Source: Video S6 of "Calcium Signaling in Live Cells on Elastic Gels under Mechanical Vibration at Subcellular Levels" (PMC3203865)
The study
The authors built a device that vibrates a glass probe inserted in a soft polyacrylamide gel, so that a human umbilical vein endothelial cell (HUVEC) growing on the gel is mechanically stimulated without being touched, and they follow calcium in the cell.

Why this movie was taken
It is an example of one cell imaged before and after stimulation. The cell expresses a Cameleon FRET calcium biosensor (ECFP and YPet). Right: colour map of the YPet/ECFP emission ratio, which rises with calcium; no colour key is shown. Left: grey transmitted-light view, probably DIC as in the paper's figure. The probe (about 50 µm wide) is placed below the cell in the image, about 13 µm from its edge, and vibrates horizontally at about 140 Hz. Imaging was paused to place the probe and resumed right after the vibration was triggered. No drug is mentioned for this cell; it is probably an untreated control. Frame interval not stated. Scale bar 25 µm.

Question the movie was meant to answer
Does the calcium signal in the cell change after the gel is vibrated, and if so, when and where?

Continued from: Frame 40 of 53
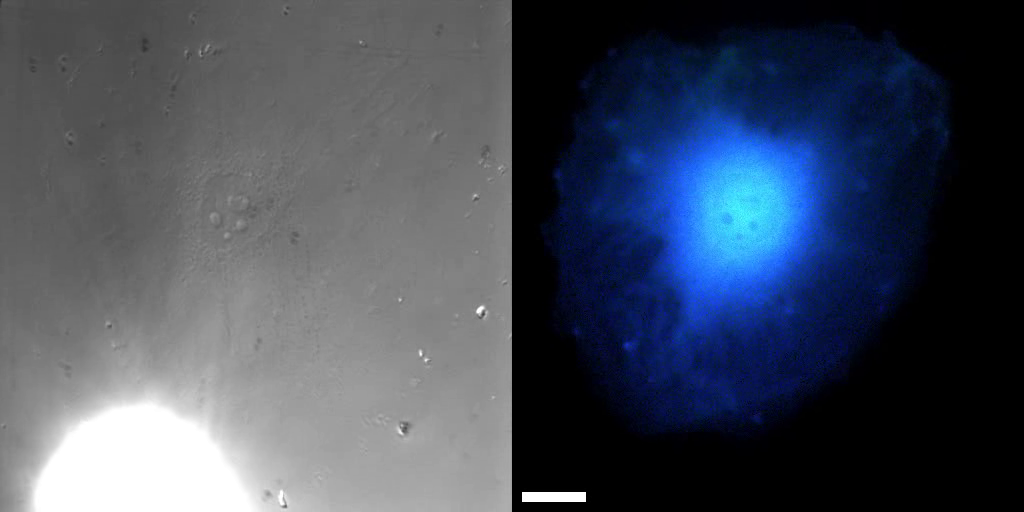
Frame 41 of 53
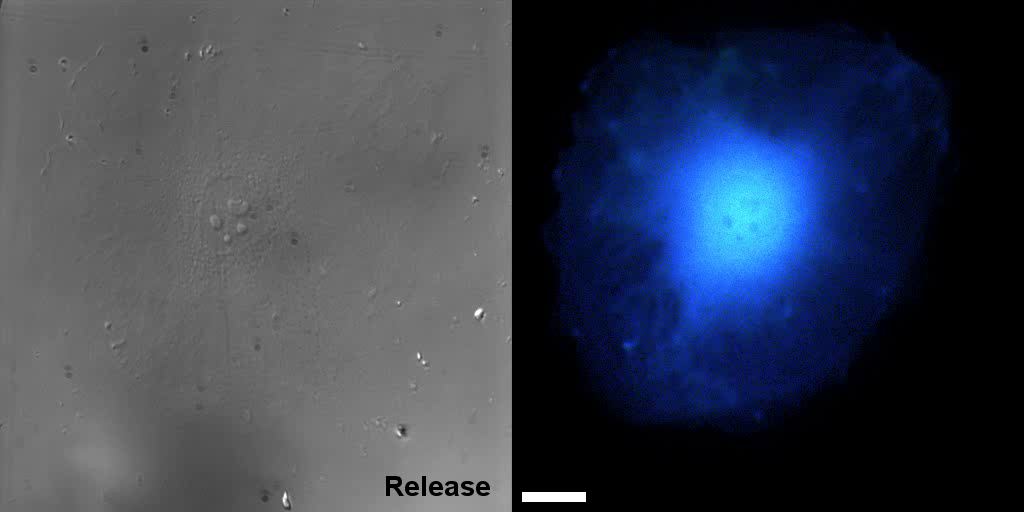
The cell stays near its resting calcium level as the probe is released from the gel. The "Release" label appears and the probe's glare gives way to a diffuse shadow, probably the raised probe out of focus. A particle beside the probe moves partly back toward its earlier position, so the gel seems to recoil by 1-2 µm. Cameleon's ratio stays low in the probe-side cytoplasm and both flanks, and the far-lobe trace has now gone. Any small easing over the nucleus is too slight to call.

Unloading the gel therefore triggers no visible calcium rise in this first frame, although a brief one could have fallen between frames and a delayed one could still follow. The cell's outline and a straight probe-side fibre remain, so it shows no gross detachment or retraction.

The label and the recoil imply that the probe pressed on the gel until about now, so the large response decayed under a sustained static load. The vibration probably lasted only a moment after its trigger, so the cell responded to the dynamic strain or to first contact, and then shut off through channel inactivation, receptor desensitisation or store depletion.

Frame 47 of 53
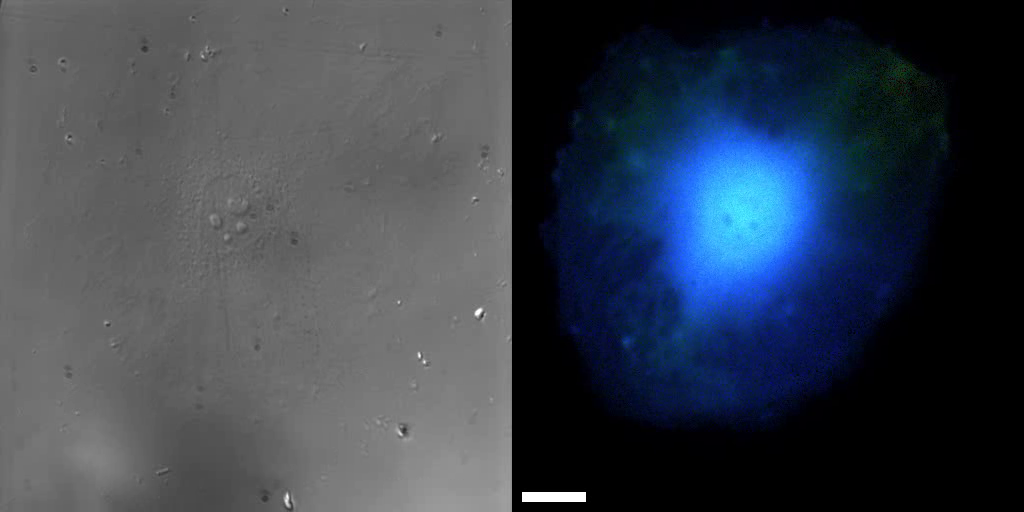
The cell is starting a new calcium rise after about five quiet frames following probe release. Cameleon's ratio stays near baseline on the probe side and both flanks. A very faint tint then appears at the far end of one flank one frame ago. The current frame shows a clear patch in the far lobe, across the nucleus from the probe, and a weaker one at that flank's far end. A slight tint also reaches toward the probe side. The sensor is dim there, so the rise is noisy, and the nucleus shows no clear change.

The far-lobe patch covers the same area as the lobe rises before vibration and during probe contact, so this is the third firing of one site. A fixed site that fires with or without the probe points to a stable cluster of IP3 receptors or membrane channels there, acting spontaneously.

The delay also argues against a direct, immediate response to unloading, although slow IP3 production or gradual gel recoil could still contribute. The second patch, with no visible joining front, could be a nearly simultaneous firing of another site or a weak wave missed between frames.

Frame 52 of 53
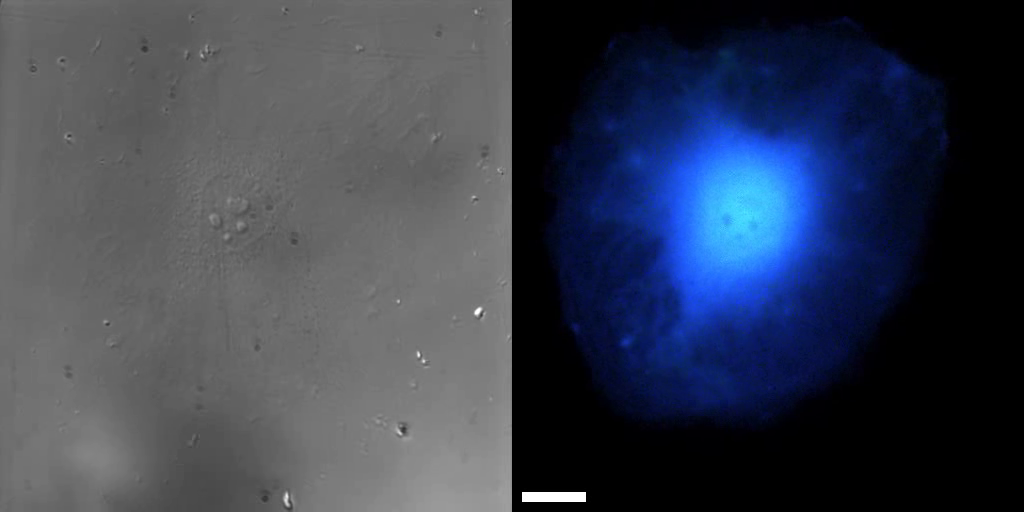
The cell ends its last visible calcium rise and returns close to rest. Cameleon's ratio in the far lobe weakens steadily from the first step. On the flank across the far side, the weaker rise first extends toward the level of the nucleus and holds for about two frames. All then fade together, leaving only a trace before the current frame. No front travels out of the lobe, but the flank rise does creep along the margin, as spreading calcium or successive recruitment of sites would produce. SERCA and PMCA probably remove the calcium once these sources close.

The nuclear ratio climbs slightly for two frames while the lobe is already falling, then eases back to its earlier level over the remaining steps. Calcium may therefore have reached the nucleus weakly, lagging behind the cytoplasm, though overlying cytoplasm and a small shift in sensor signal could also contribute.

The shadow near the probe position hardly changes, so this recovery needs no new mechanical event. The vibration response remains the only large, probe-side rise seen, consistent with strain adding to a cell that already fires spontaneously.

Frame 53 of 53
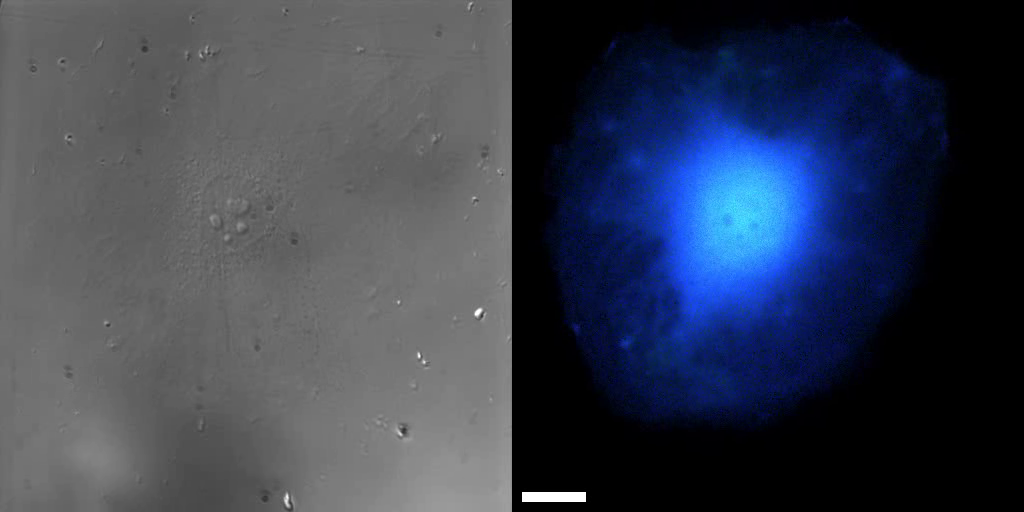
The cell ends the movie near its resting calcium level, with no visible change over this last step. Cameleon's ratio stays low around the periphery. Very weak tints at the far margin and on the probe side are no stronger than the sensor's noise in such thin cytoplasm, and the nuclear signal is back at about its level before vibration. SERCA and PMCA are probably just balancing leak again.

The cell therefore recovers after every rise, and its intact outline and unchanged nucleoli give no sign of gross damage from the probe. For the movie's question, the clearest answer is the broad, strong rise on the probe side, first seen when vibration was marked, against small local events before and after it. That fits strain-gated entry, perhaps amplified by ER release, but one spontaneously active cell without blockers cannot separate these routes or exclude an effect of placing the probe.

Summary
An endothelial cell keeps cytosolic calcium low by pumping it out (PMCA) and into the ER (SERCA), so briefly opened channels can raise it quickly. This cell starts near rest (frame 1). It then makes small local rises without stimulation: in the far lobe (about frames 7-11), on the probe side (10-13), and from there along one flank to beside the nucleus (12-15). The last two are joined by a raised band, so they may be one weak wave. The cell is then quiet until frame 22.

When vibration is marked at frame 23, Cameleon reports a larger rise over more than half the cytoplasm, strongest on the probe side and only slight on the far side. It spreads a little further at frame 24, holds for several frames, falls clearly by 28 and is almost gone by 32; the nucleus eases more slowly. Strain carried through adhesions and actin probably opened channels, perhaps with IP3-receptor release; pumps then probably restored baseline.

The far lobe fires again with the probe still in place (about 34-40). Probe release at frame 41 brings no immediate response, but the same lobe and one flank rise weakly around 46-50. The cell ends near rest. The frame interval is unknown and may have changed across the pause, so durations in seconds cannot be given.

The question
Yes: calcium changes after vibration. The rise is already present in frame 23, the first marked frame, strongest between nucleus and probe, and lasts about nine frames (23-32). Frames 13 and 23 show the contrast between spontaneous activity and the larger response. Frame 40 shows recovery with the probe still in place.

The movie answers the question partly. Place and size are clear, but onset is hidden by the imaging pause. The cell also fires without vibration, and placing the probe could itself have contributed. In this study's high-speed recordings the gel strain is greatest next to the probe and falls several-fold across the cell, matching the calcium gradient. One cell without a sham placement or blockers cannot prove cause or route, though the response's size and probe-side bias favour strain.

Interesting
1. The far lobe fires three times at the same place: before vibration, with the probe in place and after release. It is probably a stable cluster of IP3 receptors or channels. I am confident of the shared site, less so of the mechanism. The companion cell in this study also shows a faint local rise before stimulation. Faster imaging with IP3-receptor inhibition or calcium-free medium would test it.

2. The vibration response probably outlasts its stimulus, then decays under a static load. The gel's strain more than halves within about 50 ms of its peak in the high-speed recording, and a sister device showed no vibration a few seconds after triggering (PMC4422584). A particle beside the probe stays displaced until release. Decay therefore probably reflects channel inactivation, receptor inhibition or store depletion. Recording the drive signal, repeating the pulse and imaging ER calcium would help.

3. The nuclear ratio lags the cytoplasm. After vibration it still sits above its earlier level when the probe side has recovered, and in the last weak rises it peaks about two frames after the lobe. Calcium may enter through nuclear pores and clear slowly. Confidence is low to moderate, because the nuclear signal flattens at one display level in frames 24-28 and overlying cytoplasm contributes. A nucleus-targeted sensor imaged confocally would test it.

